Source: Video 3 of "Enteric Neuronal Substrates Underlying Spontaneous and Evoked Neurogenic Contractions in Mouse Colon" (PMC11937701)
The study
The authors film calcium in cholinergic or nitrergic neurons of the myenteric plexus in whole mouse colon kept ex vivo without paralysing drugs, and track tissue movement in the same recordings. The middle colon is slit open and pinned flat, mucosa down, leaving some freedom to move.

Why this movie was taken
It records a spontaneous neurogenic contraction, with no stimulus, in a ChAT-GCaMP6f mouse. Cholinergic neurons express the calcium sensor GCaMP6f (greyscale, brighter when calcium rises). The same neurons are filmed in two companion movies with brushing of the proximal or distal mucosa. Single panel, 20x objective; by the paper's convention proximal (oral) colon is to the left and distal (anal) to the right. Recordings were 2 min at 20 frames per second, but this file has fewer frames and no clock, so its exact timing is uncertain. No scale bar. The bar under the image appears to show playback position.

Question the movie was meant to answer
Which cholinergic neurons change their calcium around a spontaneous contraction, and when relative to the tissue movement?

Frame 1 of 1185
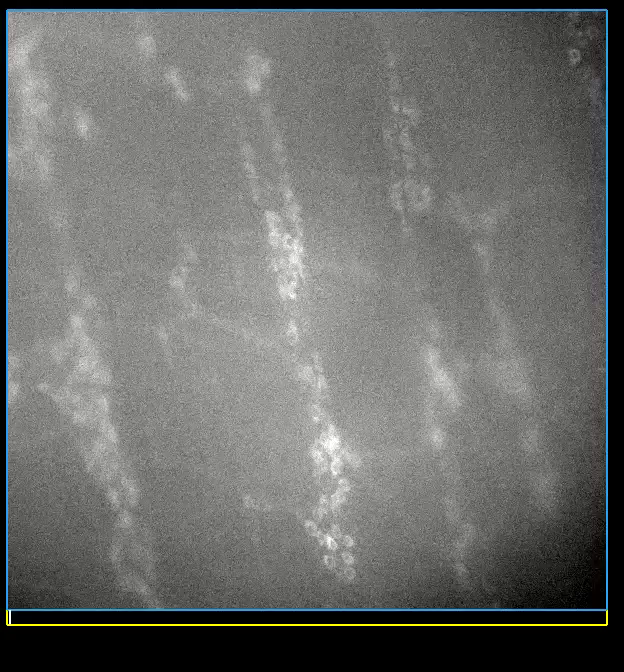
The myenteric plexus, the nerve network between the colon's circular and longitudinal muscle, is seen here through its cholinergic neurons. Their cell bodies are packed into ganglia that form several roughly parallel strands running across the oral-anal axis, the direction of the circular muscle; faint oblique or transverse strands, probably internodal fibre bundles, link some of them. From other work, cholinergic cells in this plexus include excitatory motor neurons, which release acetylcholine onto muscle, ascending and descending interneurons, and many intrinsic sensory neurons; GCaMP6f does not tell these classes apart. Firing opens voltage-gated calcium channels, so a soma should brighten when it spikes. With no stimulus and no paralysing drug, the experiment asks which of these cells change calcium before, during or after a spontaneous contraction.

Most of the circuit is probably near rest, although one frame cannot separate ongoing firing from baseline signal. Many somata in the central ganglia appear as rings, as expected when the sensor fills cytoplasm but is excluded from the nucleus. One soma low in the central strand is partly filled and already about one and a half times as bright as the rings beside it, so it may be firing. The brighter central ganglia may simply express more sensor or lie in better focus, since the flanking ones are blurred. Contraction cannot be judged until the ganglia are seen to move.

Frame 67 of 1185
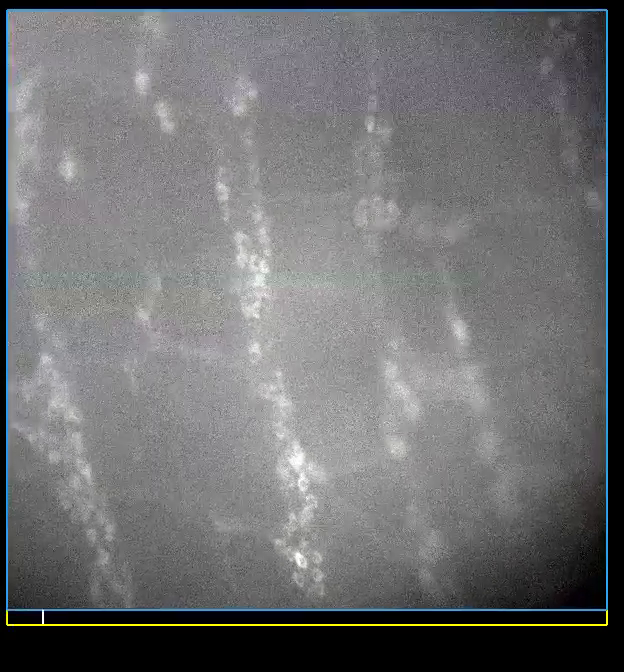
A few cholinergic somata raise their calcium while the muscle is still quiet, and only then is the sheet pulled orally. A soma on the anal edge of the mid-central ganglion, unremarkable at first, brightens by about 40 percent, peaks near frame 45 and falls back by about frame 65, a pulse of roughly two to three seconds if the file spans two minutes. Another soma, low in the same strand and bright from the outset, climbs by a further quarter, and one in the most anal strand brightens just before movement. The ganglia only jitter until about frame 53 and cells beside these do not follow, so neither focus nor stretch easily explains the changes. These cells are candidates for early drive, but their class is unknown.

The ganglia then travel together orally and along the circular axis. The more anal cells move up to three times as far orally as the most oral ones, so the strands draw about 8 to 13 percent closer along the gut, while spacing along each strand falls by only about 3 percent. The longitudinal muscle is therefore probably shortening in or around the field, perhaps helped by a pull from muscle already contracting farther orally. Tilting of the sheet could add to the narrowing.

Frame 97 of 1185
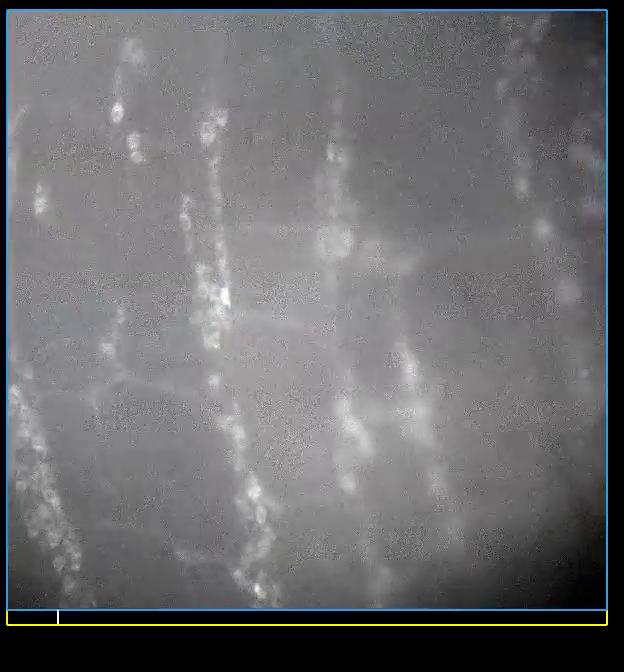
The longitudinal muscle is probably still shortening in or around this field: the anal strands travel orally almost twice as far as the most oral cells, drawing the strands together by another 7 to 10 percent. The oral travel comes in pulses, slowing early in the interval and quickening again toward its end. The circular muscle may also twitch briefly, because spacing along the strands dips to about 6 percent below its starting value near frame 76 and then recovers, although tilt could mimic a dip this small. Circumferential travel stops about three-quarters through and slightly reverses.

The soma on the anal edge of the mid-central ganglion, which pulsed before movement began, rises again in the second half and becomes one of the brightest cells. Nearby cells blur without matching it, so its calcium has probably risen a second time, now during the pull; it could be driving the contraction further or responding to stretch and synaptic input. A soma just oral to the upper central strand also brightens, but it sharpens as it does so. The earlier bright soma low in the central strand remains bright. The broad glow of the anal ganglia is too defocused to call firing.

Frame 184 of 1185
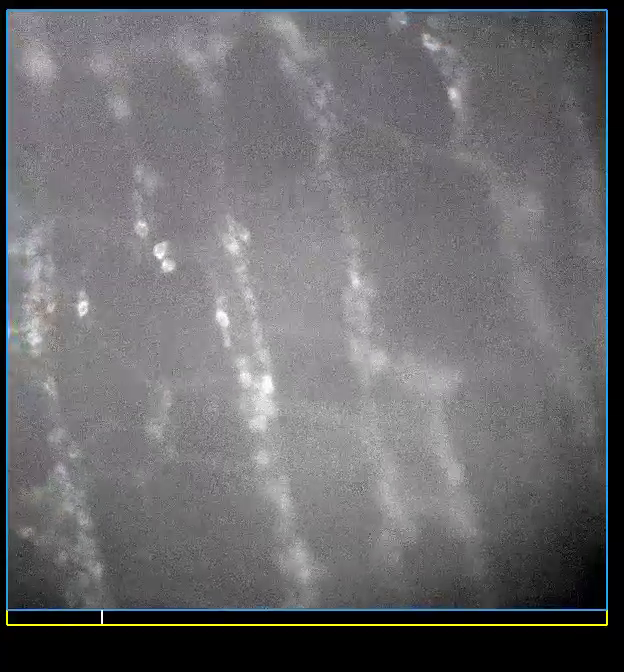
The circular muscle now shortens strongly within the field while the longitudinal muscle begins to let go. For about the first two-fifths of the interval the ganglia go on travelling orally; then they reverse, slide anally and rush far along the circular axis. From about frame 137, cells along the central strand draw 12 to 13 percent closer, mostly by frame 165, and the next anal strand compresses by about 16 percent. Over the same stretch the gaps between most strands, which had been at their narrowest, reopen by up to 14 percent. Tilting could contribute, since the trailing ganglia blur, but this is the first sustained circular shortening.

Several more cholinergic somata raise their calcium before it. A pair just oral to the upper central strand brightens near frame 105, and an elongated soma above the mid-central ganglion near frame 120. A soma low on the oral edge of that ganglion lights at about frame 121, peaks near 150 and fades by about 170, a transient that brackets the onset of shortening. A second soma higher on that edge rises only once compression is under way and then persists, as does the anal-edge soma. The early cells could be helping drive contraction and the later one responding to stretch or synaptic input; timing alone cannot decide. The bright soma low in the strand has left the field.

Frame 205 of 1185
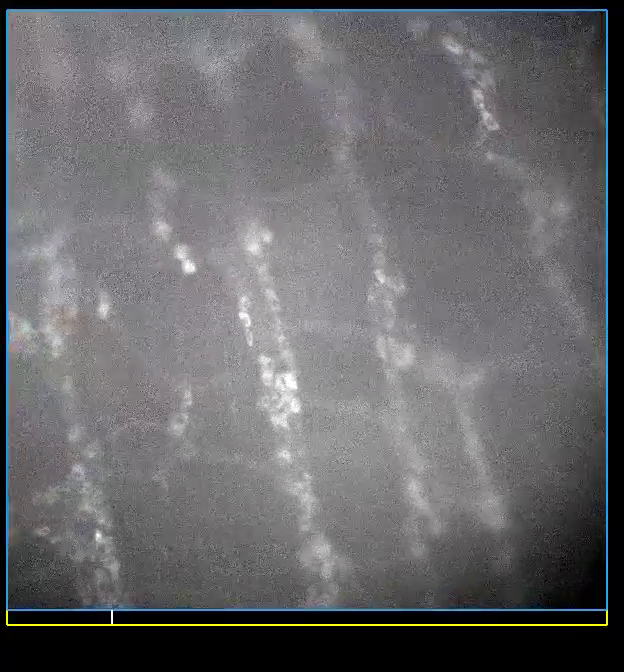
The circuit is probably holding the local circular contraction rather than deepening it. The ganglia have almost stopped travelling along the circular axis, and cells along the central strand draw together by only about another two percent, little beyond what tilting could produce. They instead slide steadily anally, the anal strands slightly farther than the oral ones, so the gaps between strands widen by about 3 percent. The longitudinal muscle is therefore probably still easing, although muscle shortening farther anally or recoil of the pinned sheet could also carry the slide.

The mid-central ganglion remains strongly lit, and its anal-edge soma stays among the brightest cells, consistent with cholinergic firing outlasting the rapid shortening. Many neighbours become crisp outlines together while cells at the oral end blur, so refocusing explains most of their apparent change. Two late calcium rises are more convincing: a second soma lower on the anal edge of the mid-central ganglion climbs toward the end, and one small cell in the lower oral ganglion brightens midway and persists. No ganglion-wide burst is evident.

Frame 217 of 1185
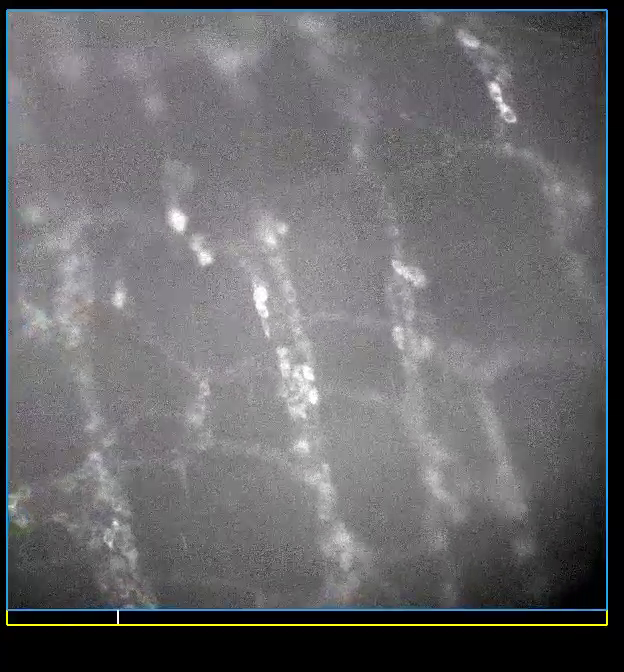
The cholinergic circuit is recruiting more scattered neurons while the local muscle appears to hold its length. A soma in the small group just oral to the central strand turns from an outlined cell into one of the brightest early in the interval, and stays bright. A soma farther oral rises around the middle, as does one in the next strand anally. Blur can fill in a ring, but it should not make a cell outshine its neighbours, so calcium has probably risen in these three. The upper anal ganglion sharpens as it brightens, making firing there less certain.

The ganglia keep sliding anally, with a smaller circumferential shift, but spacing along and between strands barely changes. These later cells therefore brighten without fresh local shortening. They could be responding to tension or synaptic input, or driving muscle beyond the field. Their spread across strands fits distributed recruitment, still not a ganglion-wide burst.

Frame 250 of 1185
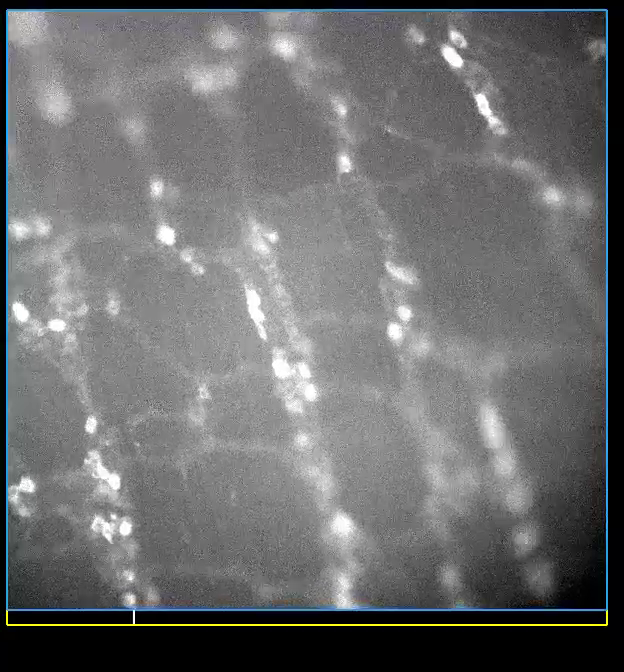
The cholinergic circuit has moved from scattered firing to recruitment across nearly every strand within about three seconds, if the file spans two minutes, and the circular muscle is shortening again. A cell in the most anal strand and a pair in the strand just anal to the central one flare almost together, and two somata in the oral strand follow. By mid-interval, the lower oral ganglion holds several bright somata beside dim neighbours, and another lights low in the central strand even though it is blurred. A soma in the upper oral group rises last. Such cell-by-cell contrast in sharp tissue indicates calcium rather than focus; the blurred anal and upper cells are less certain.

Upper ganglia move toward lower ones, drawing cells about 4 to 6 percent closer along the circular axis, while most gaps between strands widen by about 2 to 4 percent, as if the sheet lengthens along the gut as it narrows. The anal slide stops early and becomes an oral drift. Because shortening resumes around this recruitment, the cells that brightened just before it may have helped drive local muscle, though stretch feedback remains possible.

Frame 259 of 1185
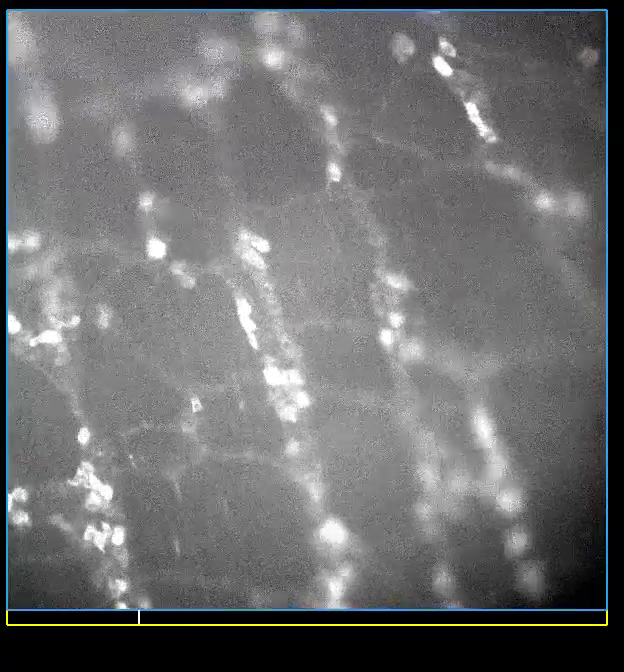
The cholinergic circuit is sustaining its widespread recruitment and adding a few cells while the circular muscle probably keeps shortening slightly. The somata already bright in the oral, central and next anal strands mostly stay bright. If this file spans the full two minutes, the interval lasts only about a second, so slow clearance of calcium could explain part of that persistence.

In the oral-edge ganglion, calcium rises abruptly early on beside an already bright soma, in an elongated body and a curved profile that is either a proximal process or a second cell, and both stay lit. In the mid-central ganglion, a dimmer soma at the lower end catches up with its active neighbours. The upper central pair also brightens but sharpens, so focus may contribute.

The ganglia drift orally together, so strand spacing is unchanged. Upper ganglia move farther along the circular axis than lower ones, bringing cells about 1 to 2 percent closer. That is small enough for tilt to matter, but continues the earlier trend.

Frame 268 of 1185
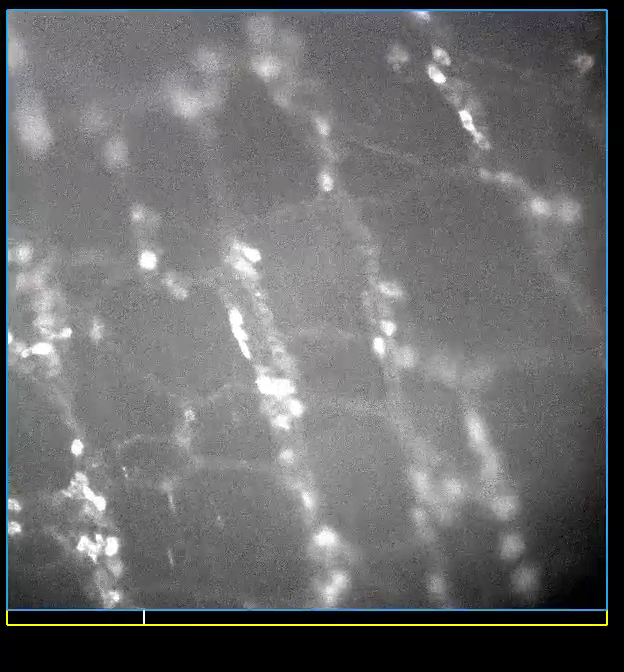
The cholinergic circuit is mostly holding its widespread recruitment, and I see no convincing new cell joining. The bright somata in the oral, central and next anal strands largely persist, including the elongated body in the oral-edge ganglion and the active group in the mid-central ganglion.

An exception is the upper part of the most anal strand, where a chain of bright cells gradually dims, leaving its upper member as a bright ring and the lower one fainter. A nearby cell sharpens meanwhile, so defocus is an unlikely cause and calcium has probably started to fall there, an early sign that cells may leave the active state at different times. The small isolated cell oral to the central strand merely loses its outline, probably through focus.

Ganglia keep drifting orally together, so longitudinal spacing holds. Oral strands move roughly twice as far circumferentially as the most anal ones, shearing the sheet. Central and anal strands shorten by about one percent, within reach of tilt, so any further circular contraction here is slight.

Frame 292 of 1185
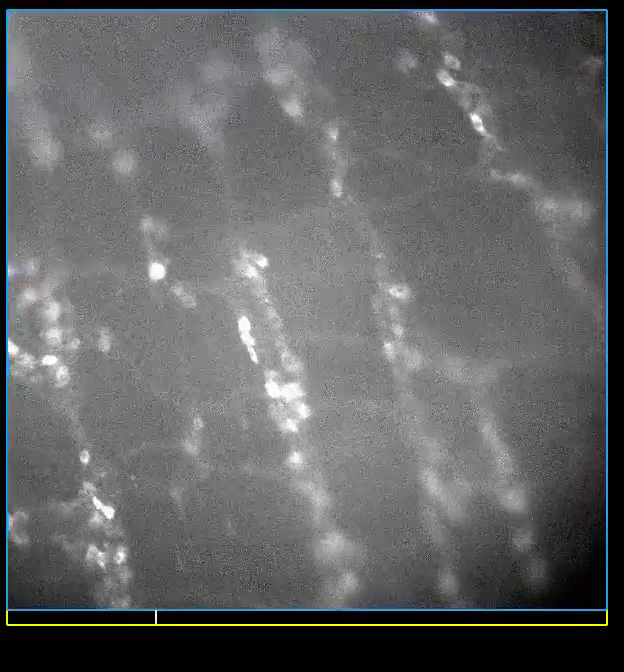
The cholinergic circuit is starting to disengage unevenly while the circular muscle still holds its shortening. The clearest fall is in the next anal strand, where the lower soma of the recently recruited pair loses over a third of its contrast while its partner close by dims much less; such a difference between neighbours points to calcium falling rather than focus. The chain in the most anal strand dims as well, extending its earlier decline. In the lower oral ganglion, by contrast, a small soma dims only slightly and the bright cells around it, including the elongated body, stay lit. The isolated soma oral to the central strand and much of the mid-central ganglion also stay bright. A soma just below that ganglion brightens modestly, perhaps a late calcium rise. Fading fibres and blurred lower central cells more likely reflect focus.

The oral drift gives way to a shared anal slide, leaving strand spacing almost unchanged. Oral strands again travel farther circumferentially, and central cells draw about 2 percent closer. The muscle therefore shows no local relaxation yet, as expected if force outlasts part of its neural drive, although these cells need not be motor neurons.

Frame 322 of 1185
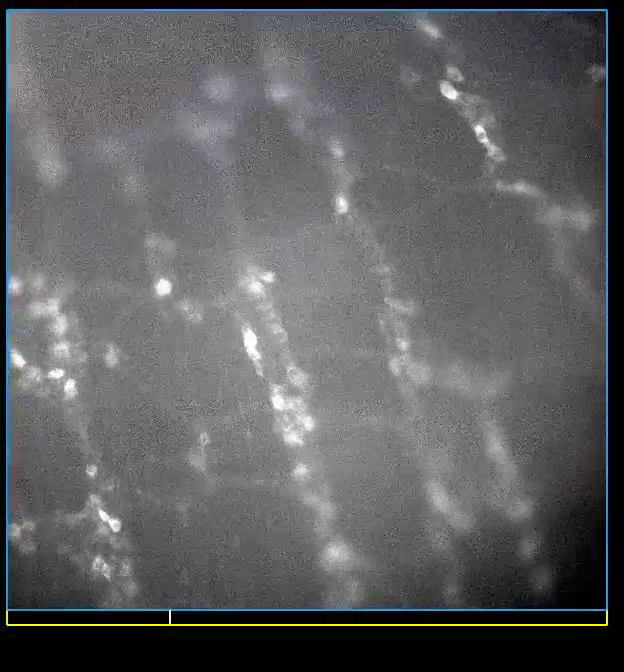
The cholinergic circuit keeps disengaging cell by cell, yet some cells hold, recover or join late while the circular muscle stays shortened. The anal-edge soma of the mid-central ganglion, bright since before the circular shortening, drops to a lower level near frame 300, while its neighbour lower on that edge stays bright; this breaks the merged glow of the cluster into separate profiles. In the lower oral ganglion, one of the lower bright somata fades to about half its peak contrast while the elongated body above it holds. An upper soma in the next anal strand fades too. Calcium is probably falling in these cells, since neighbours in the same tissue do not follow.

Against this trend, a soma at the lower end of the upper oral ganglion brightens by mid-interval and largely stays lit beside a slightly fading neighbour. The chain in the most anal strand and the uppermost visible soma of the next anal strand recover much of their brightness, so their earlier dimming was temporary, through firing or focus. Neurons thus have staggered active periods, rather than switching off together.

The ganglia slide along the circular axis, fastest mid-interval, and then nearly stop. Central cells end about 2 percent closer, within reach of tilt, with no sign of local relaxation.

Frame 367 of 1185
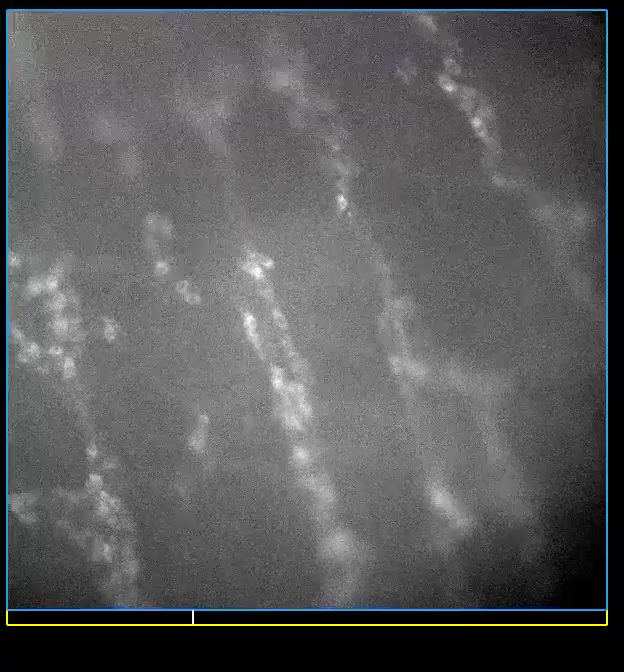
Most of the cholinergic cells still active now switch off within a few seconds of each other, as the circular muscle may be starting to let go. The elongated body in the lower oral ganglion stays bright until about frame 341 and has lost half its signal a few frames later. The isolated soma oral to the central strand also holds its level until about frame 343 and then falls steadily, even as two neighbouring rings sharpen. The elongated soma above the mid-central ganglion and a cell on that ganglion's oral edge follow by the end. Calcium has therefore probably fallen in several strands at nearly the same time, unlike the scattered earlier losses, though late contrast loss across the field exaggerates it. I see no convincing new recruit.

After a small further slide, the oral and central ganglia reverse circumferentially from about frame 340, fastest at the end; the next anal strand slides on longer, turns about 15 frames later and moves back roughly half as far, so the sheet shears. Spacing in the oral and central strands widens by perhaps 1 to 2 percent, which tilt could mimic. Because this late shutdown almost coincides with the reversal, waning excitatory drive could be letting the muscle relax, but recoil led from outside the field or loss of stretch input to the neurons is equally possible.

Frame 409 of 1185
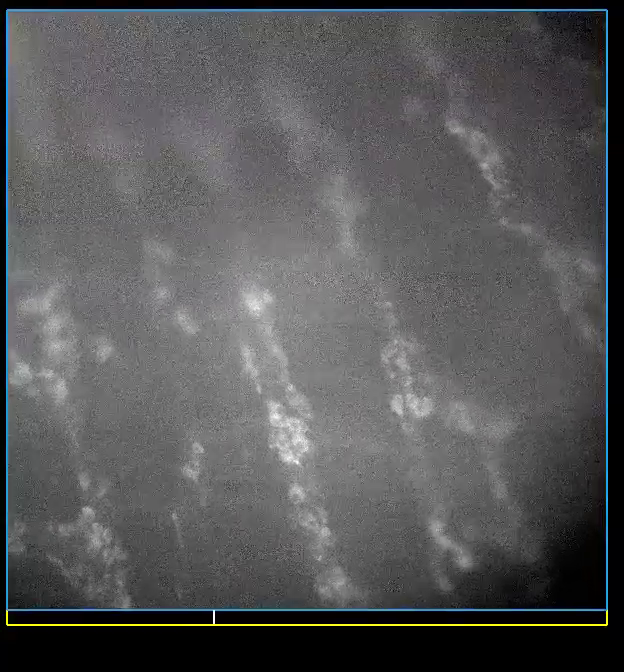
The circular muscle is probably relaxing first on the oral side of the field. After a brief pause, all ganglia shift along the circular axis, fastest in the first half and slowing later. Within the oral strand, lower cells travel farther than upper ones, so spacing widens by about 5 percent; the central strand lengthens by only about 1 percent, and the next anal strand does not lengthen. Strands also spread slightly along the gut, suggesting that longitudinal shortening is easing or the sheet is being stretched from outside. Tilt contributes, because upper tissue blurs as lower tissue sharpens.

That refocusing probably explains why the mid-central ganglion resolves into a honeycomb of cells and a pair in the next anal strand becomes distinct, so I would not call either new firing. Bright cells in the most anal strand lose their prominence, and an elongated soma above the mid-central ganglion fades, consistent with continued calcium decline, though defocus may contribute. No new recruit is convincing.

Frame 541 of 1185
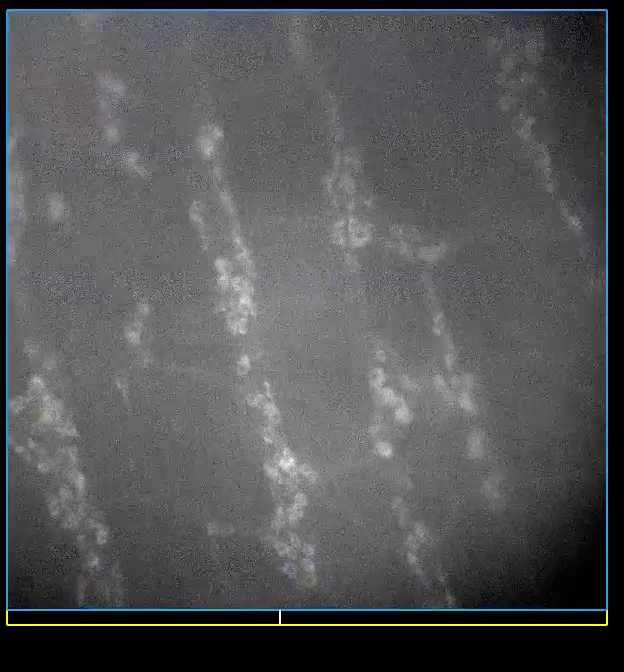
The circular muscle is now relaxing clearly across the field. The release comes in two steps: the ganglia shift along the circular axis, pause briefly, then slide quickly and nearly stop by the end, drifting mostly orally. Upper cells travel farther than lower ones, so the central strand lengthens by about 15 percent and the next anal strand by slightly more, recovering much of the earlier shortening. Relaxation has therefore reached strands that lagged in the last note. As the strands lengthen, most draw about 3 to 8 percent closer along the gut, the reverse of their spreading while the circular muscle shortened, as expected if the sheet narrows in one direction when it is released in the other. Flattening, seen as upper tissue sharpens, may add to the lengthening but is unlikely to explain it all.

The cholinergic circuit looks much quieter. The uppermost central soma group, the mid-central ganglion and the pair in the next anal strand lose prominence, the pair fading to dimmer rings, consistent with falling calcium and reduced excitatory drive. Activity may not be fully over: one soma in the lower central ganglion and a few cells low in the next anal strand still outshine neighbours, though high resting signal could look the same. Passive recoil or inhibitory neurons, unlabelled here, could also aid relaxation.

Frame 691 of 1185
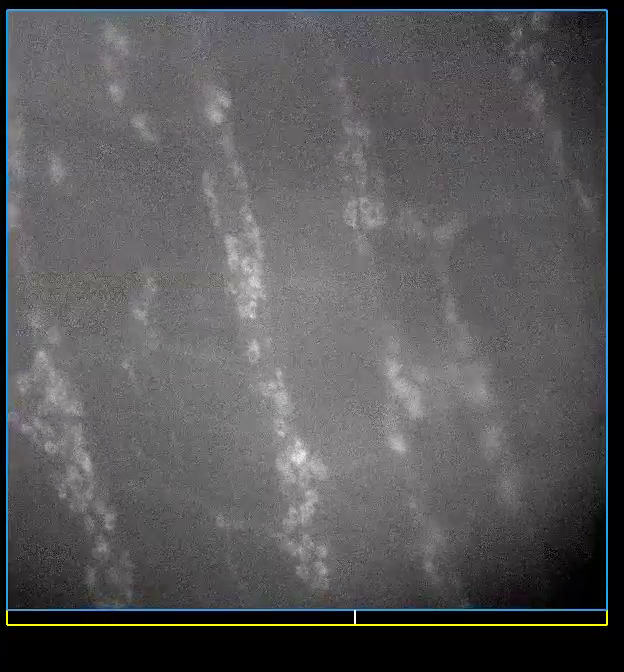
The circular muscle keeps relaxing, more gradually than before, with no clear new wave of cholinergic firing. Cells along the central strand spread another 9 percent apart, and the oral and next anal strands also lengthen, by about 6 to 10 percent, so the release is shared across the field. The ganglia first drift orally, then reverse and move anally to the end. The central and anal strands move farther than the oral ones, slightly widening the oral gap, probably through longitudinal easing or outside pull.

On top of this drift the ganglia now rock regularly along the circular axis, about once every 43 frames and by roughly one cell body, or about 14 times a minute if the file spans two minutes. In mouse proximal colon, pacemaker interstitial cells of Cajal fire at about 15 per minute and drive the muscle (PMC7806270), so these are probably myogenic phasic contractions returning.

Most cholinergic somata remain modest rings, consistent with quiet or low-level activity. One soma in the lower central ganglion stays brightest throughout, as muscle lengthens around it. That persistence favours high resting signal or tonic firing over a contraction-locked burst, though stretch-driven firing is possible. The pair and its bright lower neighbour in the next anal strand fade late, but they blur as they do, so I cannot call this falling calcium.

